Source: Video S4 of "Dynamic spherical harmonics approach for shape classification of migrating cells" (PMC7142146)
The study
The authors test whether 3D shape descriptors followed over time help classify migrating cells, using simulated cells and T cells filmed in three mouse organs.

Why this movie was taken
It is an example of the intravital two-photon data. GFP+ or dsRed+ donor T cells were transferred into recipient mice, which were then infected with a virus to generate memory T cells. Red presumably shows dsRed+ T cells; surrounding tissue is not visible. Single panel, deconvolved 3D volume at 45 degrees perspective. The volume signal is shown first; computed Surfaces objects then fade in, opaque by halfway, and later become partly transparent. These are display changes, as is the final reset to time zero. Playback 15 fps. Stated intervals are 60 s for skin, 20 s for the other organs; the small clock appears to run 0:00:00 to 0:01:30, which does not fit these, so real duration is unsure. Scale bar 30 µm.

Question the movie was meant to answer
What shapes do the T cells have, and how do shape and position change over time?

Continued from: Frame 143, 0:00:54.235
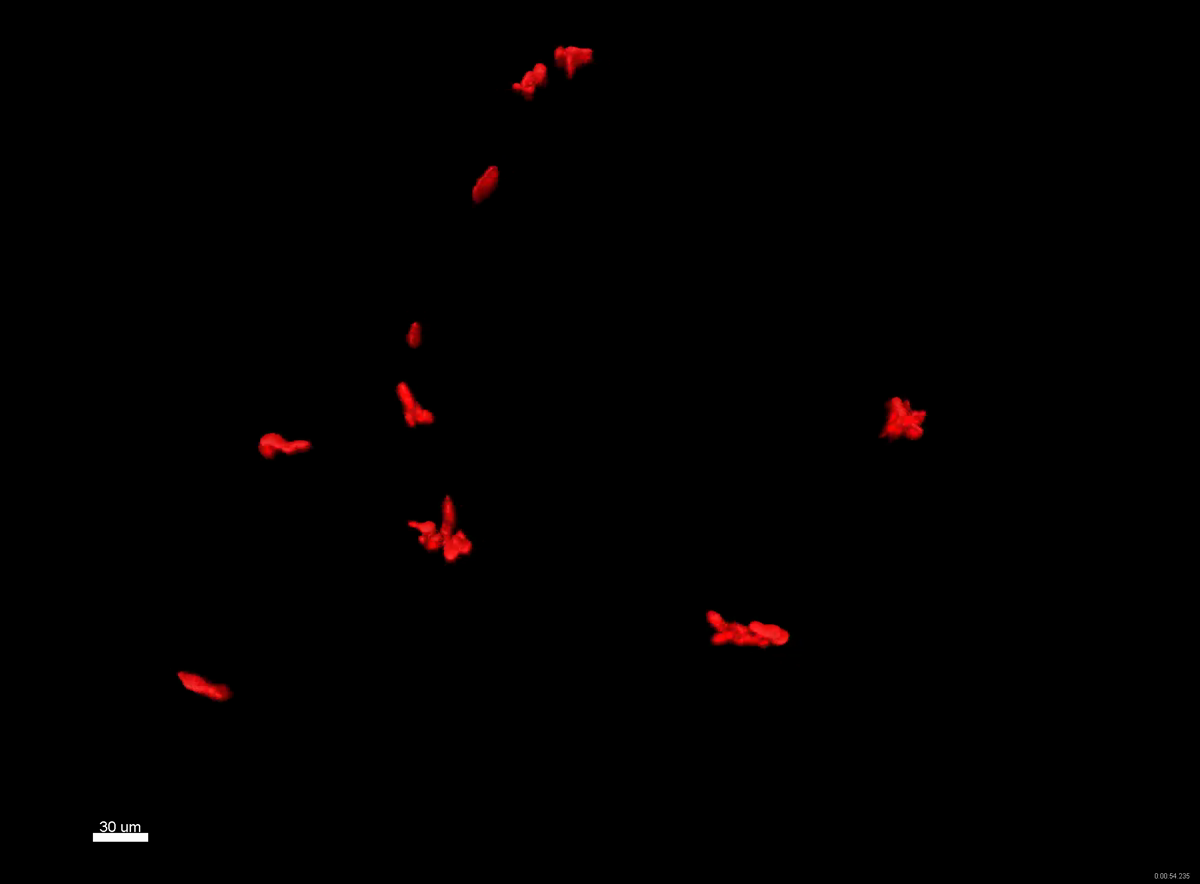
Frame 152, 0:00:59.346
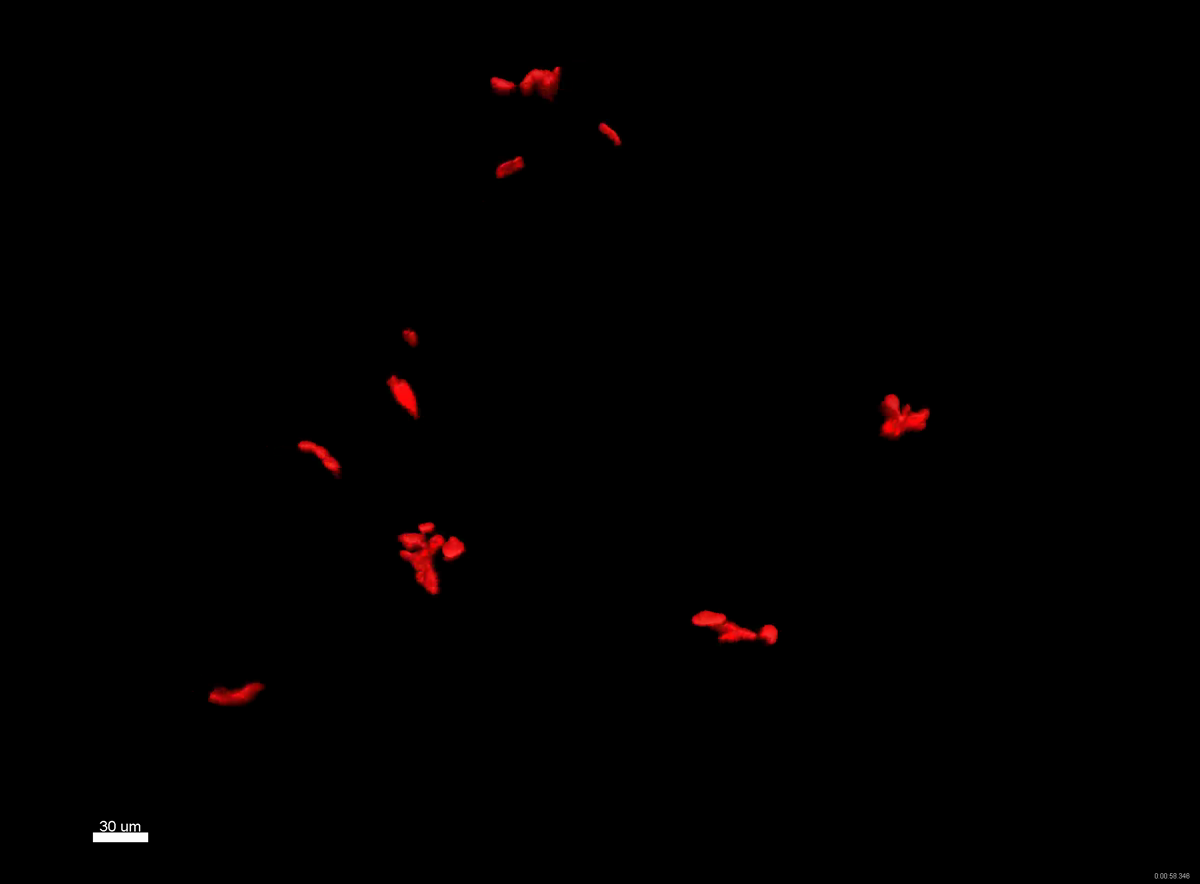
The T cells turn last interval's probing back into travel. The former arc-shaped cell shows it most clearly: its thick body empties into its slender process, leaving a thin strand with both ends about 20 µm farther on, so the process was the front. It is going back along its old path for the second time, and again passes through the same bent shapes, so the route probably dictates the form. The near body of the former arch folds its branches into one tapered body and backs up 5–10 µm. The far cell that had advanced about 17 µm also returns almost to where it set out, shrinking. The small near cell glides about 17 µm with little change in length, while the many-armed cell only merges its arms into about three, almost in place.

In the crowded cluster, a gap briefly opens, supporting at least two cells. One then extends about 20 µm toward the viewer as the other draws in its upright arm and rounds up; they end close together, contact unresolved.

In the overlapping pair, one front arm swells and advances about 7 µm, while the opposite end narrows to a knob on a thin neck. This fits a favoured front with a lagging rear, though two separating cells remain possible.

The two farthest bodies join and part again, and another cell enters nearby.

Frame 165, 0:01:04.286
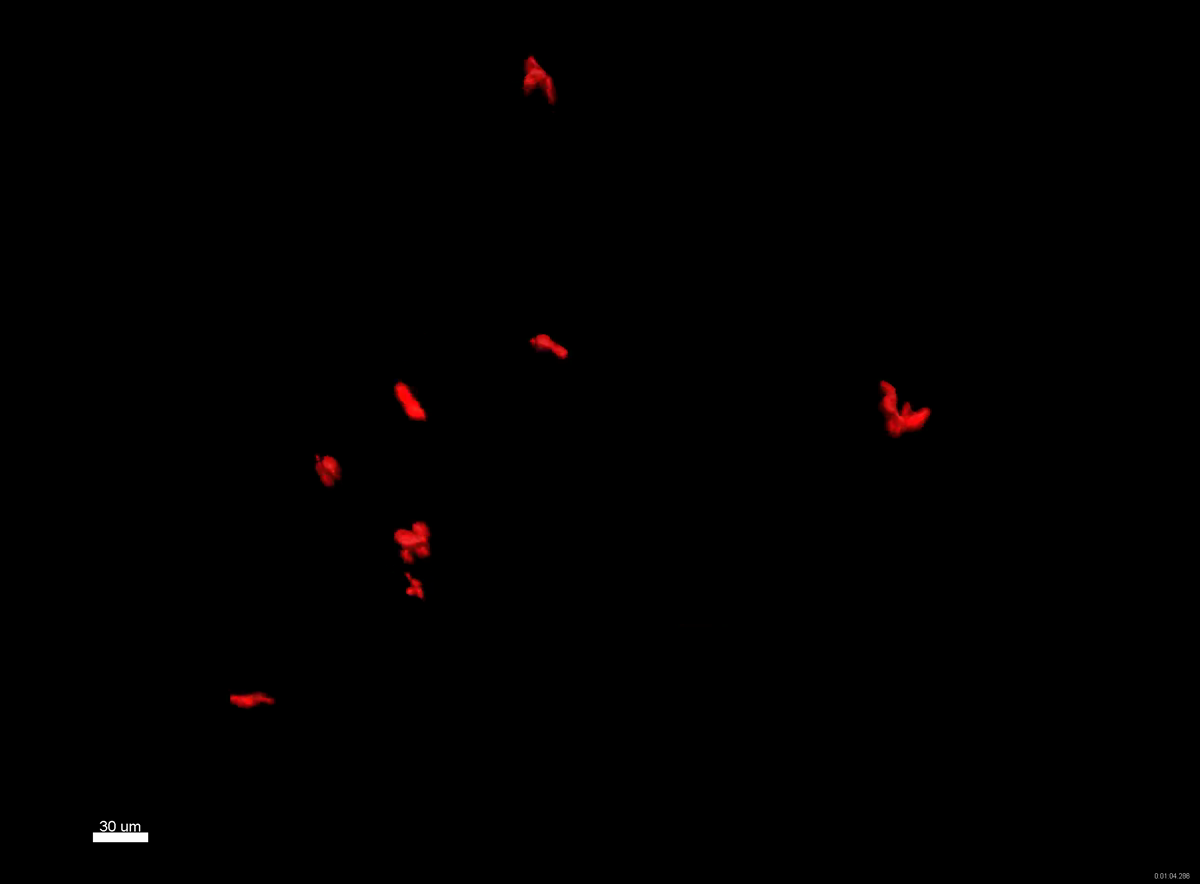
The T cells mostly let go at the rear or drop rival arms, and the crowded groups resolve. In the overlapping pair, the necked knob shrinks and disappears as the rest gathers into one spindle toward the favoured front. This fits one cell retracting a lagging rear, though a second cell leaving the volume remains possible; the spindle then shrinks and vanishes, probably by exit.

The thin strand draws its rear into its front and becomes a compact body about 17 µm long, back at its starting site and shaped as when it last paused there. The near cell first pulls its rear in by nearly 10 µm, then extends a thin tip, so contraction precedes new protrusion. The former arch's near body backs up further and grows a side lobe at its far end, then absorbs it and slides forward again by over 10 µm, ending as a smooth rod close to where it was.

In the cluster, a clear gap now confirms separate bodies: one folds into a lobed mass, while the other thins to a small remnant. The many-armed cell lengthens one arm by about 10 µm without travelling.

Two far cells and the dwindling small piece disappear, and a new cell appears, so exchange with unseen depths probably continues.

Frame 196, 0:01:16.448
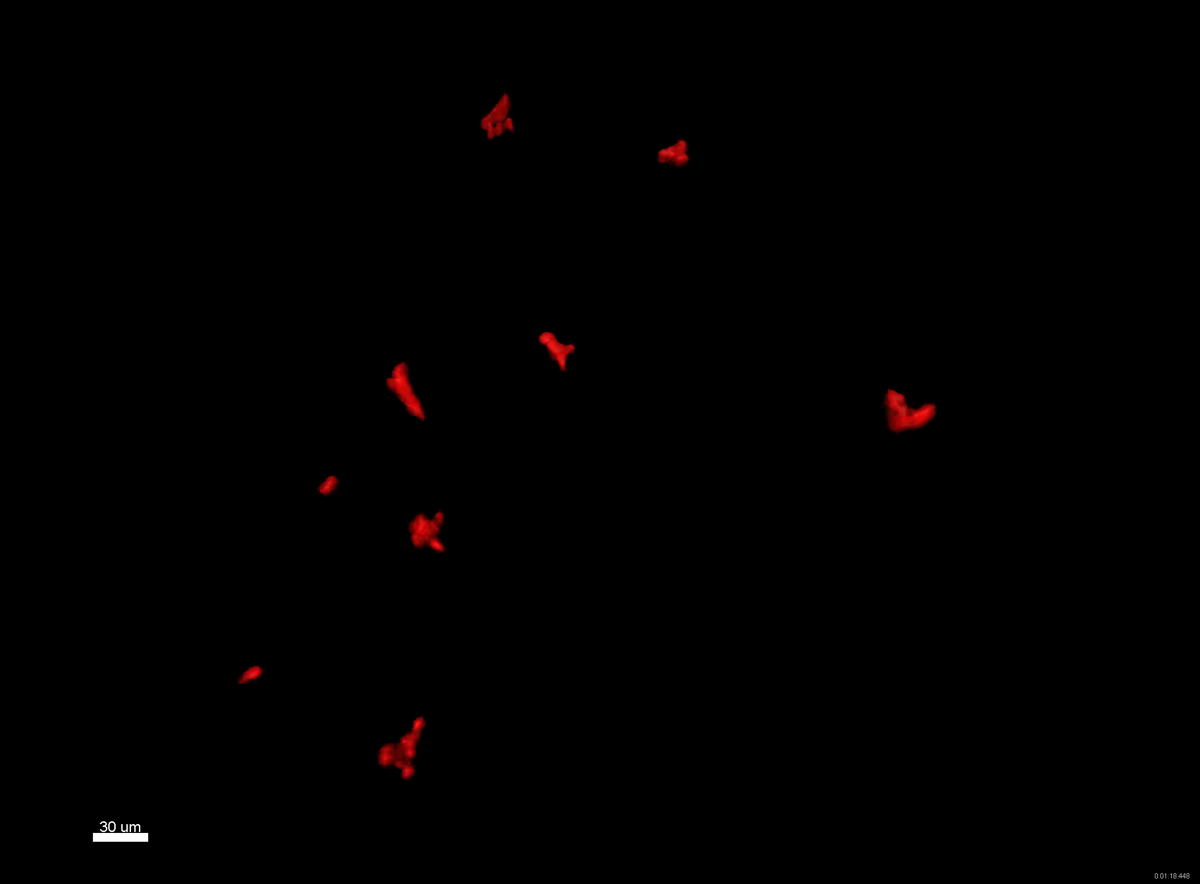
One T cell now makes the straightest run so far. The small remnant below the lobed cell gives way, within one image, to a small body about 20 µm farther on; this is probably the same cell returning from a depth outside the volume, though another cell is possible. It grows, briefly forks, drops a branch and streamlines into a slender rod, then forms a broad front with a thin tail, covering a little over 70 µm toward the viewer with almost no deviation, about 17 µm/min if images are 20 s apart. Its front ends split into several lobes, as if probing again. Keeping one front while the rear keeps pace probably explains the distance.

The farthest cell likewise swings from an arch to a long axis, moves about 30 µm and sprouts short front lobes. By contrast, its lobed neighbours remodel with little travel: the rosette-like cell folds its lobes into a compact body with two arms, and the V-shaped cell fills out in place. The smooth rod slides about 10 µm forward and bends, then straightens to over 30 µm as it slides back, retracing one short track.

The compact cell stretches, turns and dwindles, probably leaving the volume. The near cell vanishes, and a small cell later appears close by, perhaps the same one returning; another enters far away.

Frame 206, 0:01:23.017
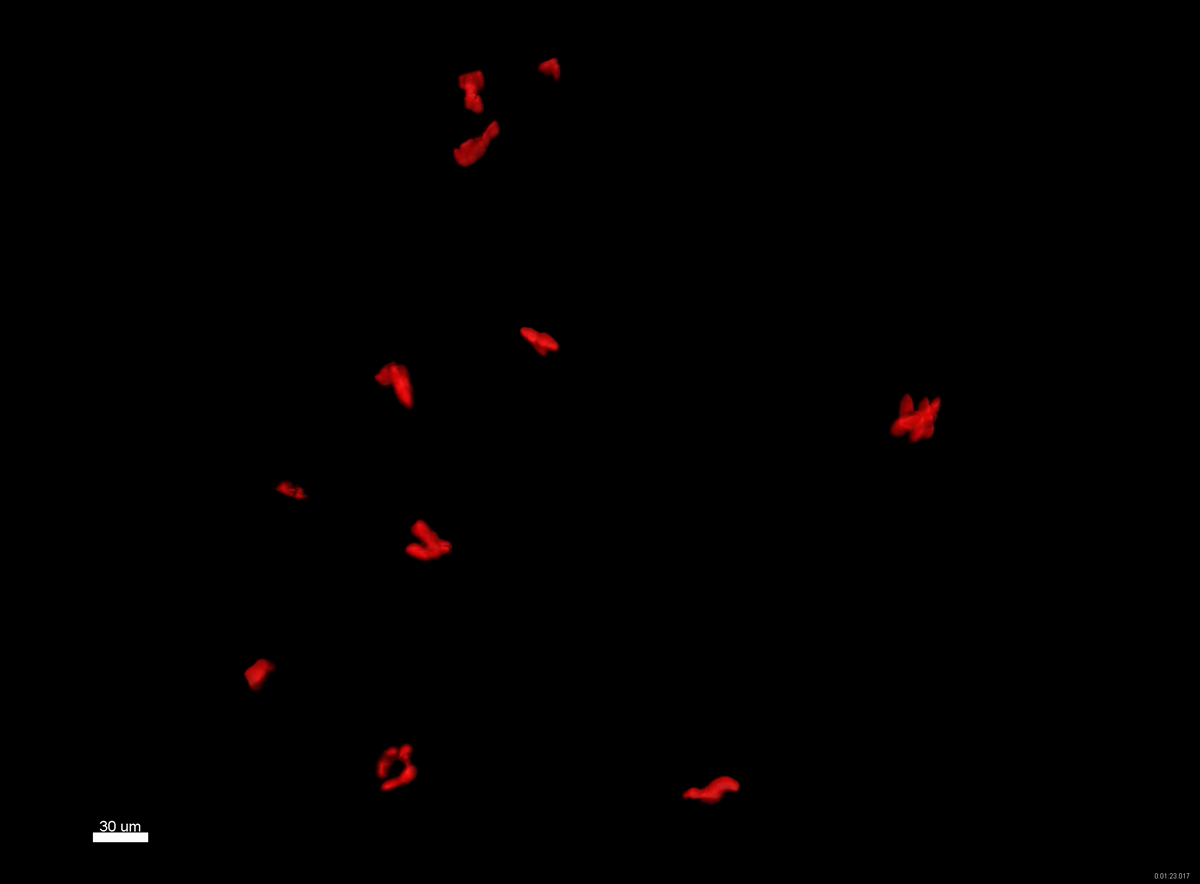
The run ends in local probing: the runner keeps its front lobes but draws in its far tail, and its body opens into a ring with a gap roughly 10 µm wide, while it shifts less than 10 µm. Its arms may be surrounding an unlabelled obstacle, as the central cell's did briefly.

The farthest lobed cell does the reverse. One of its short front lobes lengthens, cytoplasm probably passes through a thin waist into it, and the cell ends with a thick front and narrow tail about 15–20 µm on.

The smooth rod pulls in its near tip by about 10 µm and grows a side lobe at its far end, where it also sprouted one on an earlier visit. The rosette-like cell folds into a V, and the V-shaped cell splits into several parallel arms, both almost in place. The dwindling compact cell is replaced within one image by a thin strip about 20 µm away, which then stays; it may be the same cell re-entering or another one.

A new cell enters at the near edge as a flat sliver, lengthens to over 30 µm, then bends. Two others appear at the far side, while one small cell there shrinks and disappears.

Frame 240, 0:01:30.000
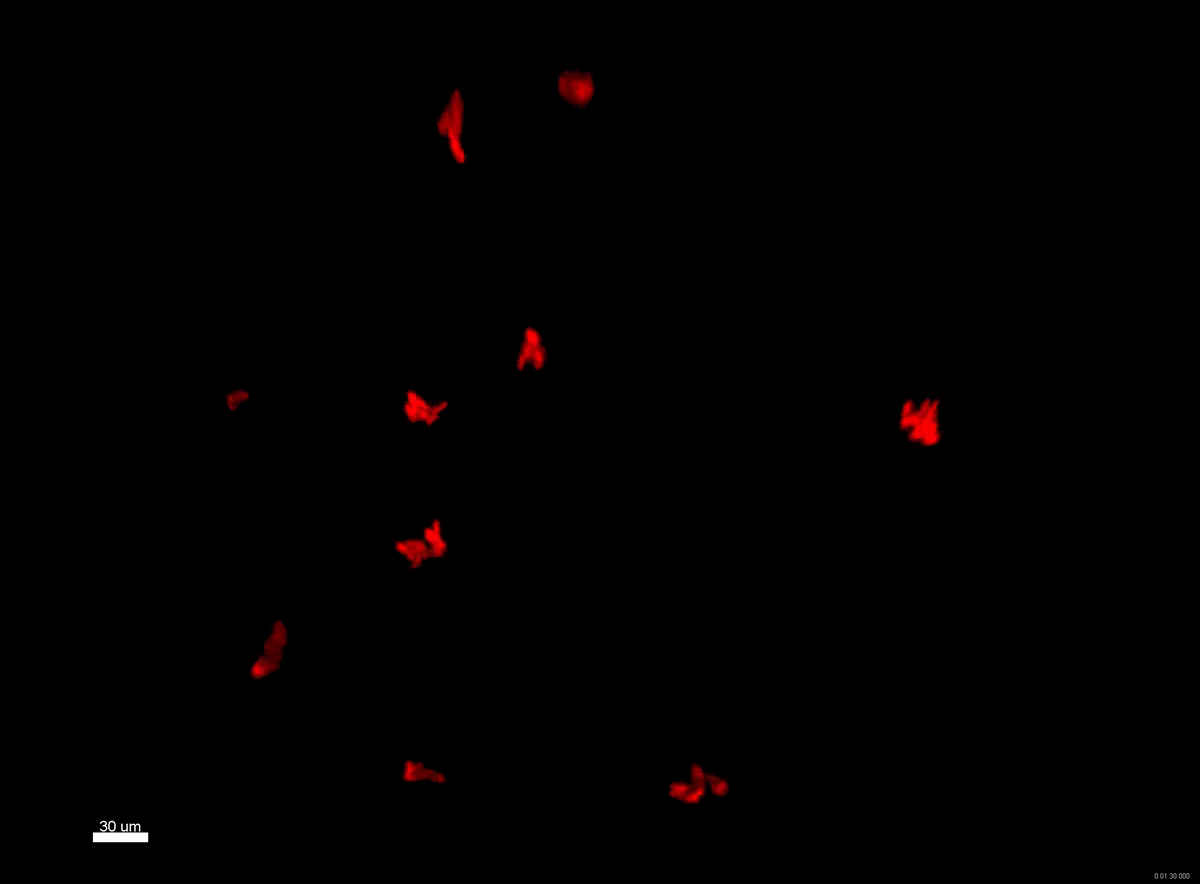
The T cells finish by trading shapes while most travel little. The runner breaks its ring and gathers into a short branched bar, shifting about 15 µm. Any hold on an obstacle was therefore brief, and the loop may simply have been two arms meeting or overlapping. The smooth rod absorbs its side lobe, streamlines, then moves roughly 20 µm forward and forks at its near end, close to where it bent on its last forward slide. It is therefore going back and forth on one short track rather than committing to a new path.

The compact near cell pushes out a faint process toward the far side, stretching to about 35 µm. The near-edge cell straightens, then breaks into linked lobes almost in place, and the many-armed cell stays put. At the far side two bodies become one forked form, by joining or by one leaving. The thin strip vanishes, and a small curved cell appears over 50 µm away, probably a different cell.

The stillness late in the interval is a repeated image, not arrest. Overall, elongation often accompanies travel, but branching and stretching also occur in place, so shape needs position beside it.

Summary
The T cells, memory CD8+ cells most likely in the submandibular salivary gland, search by repeatedly sending out protrusions, choosing one and pulling the body after it. Probably, actin extends the fronts and myosin contraction frees the rear; neither is labelled. In this gland such cells are known to insert competing protrusions into gaps, largely without integrins (PMC7917134). From 0:00:05 to 0:00:14 one cell forked, favoured one arm and became a single rod. It stretched to nearly 50 µm by 0:00:19, and its rear caught up by 0:00:23. A central cell formed a loop, split into arms and realigned, yet travelled about 120 µm between 0:00:22 and 0:00:44. The straightest run, a little over 70 µm, came between about 0:01:05 and 0:01:16, and probing followed. Other cells went back and forth over one short route. Cells entered and left the volume, although some one-image absences are gaps in the reconstructed surfaces. Each clock second is one image, so the 90 s are not real time; at the 20 s stated for this organ the movie lasts about 30 minutes. The median step then corresponds to about 7 µm/min, against about 1.6 µm/min in the study's skin movie at 60 s.

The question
The movie answers this partly. The T cells are compact, rod-like, tapered, forked, looped or many-armed, and single cells pass through several of these forms. Slender forms tend to accompany travel: measured over four images, the fastest quarter of track segments averaged about 33 µm long and the slowest quarter about 25 µm. The link is moderate, because some cells stretch without moving, the many-armed cell stays almost in place from 0:00:54 to the end, and the central cell travelled far while branched. Shape also follows place: one cell takes the same bent forms at the same positions on every pass. Projection, cut edges, merging neighbours and the changing display prevent true 3D shape values, and speeds depend on the assumed interval. The value of shape for classification is not shown.

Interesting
1. The arc-shaped cell goes back and forth between two sites about 35 µm apart, four passes in all (0:00:05–0:00:14, 0:00:19–0:00:28, 0:00:38–0:00:47 and 0:00:53–0:01:02), rounding up and pausing at each end and repeating the same outlines. The smooth rod does the same over about 20 µm after 0:00:51, covering over 100 µm for a net shift under 20 µm. The repeated route is clear; a fixed channel, perhaps between acini or along macrophages, is a guess. Test by labelling epithelium, matrix and macrophages, and by depleting macrophages.

2. The brightest cell shifts about 60 µm by 0:00:23, then returns to within roughly 30 µm of its start and stays there, remodelling many arms. It may have met a target or be confined by tissue. The dwelling is fairly clear, the cause a guess. Test by labelling acini, macrophages and antigen, with a calcium reporter in the T cells.

3. Cells stretch with one end held, then shorten or advance as it is freed (0:00:19 to 0:00:23; 0:00:35 to 0:00:39). A nucleus caught in a gap, friction or adhesion could hold the rear. The sequence is fairly sure, the mechanism is not. Test with nuclear and myosin reporters, integrin blockade and myosin inhibition.

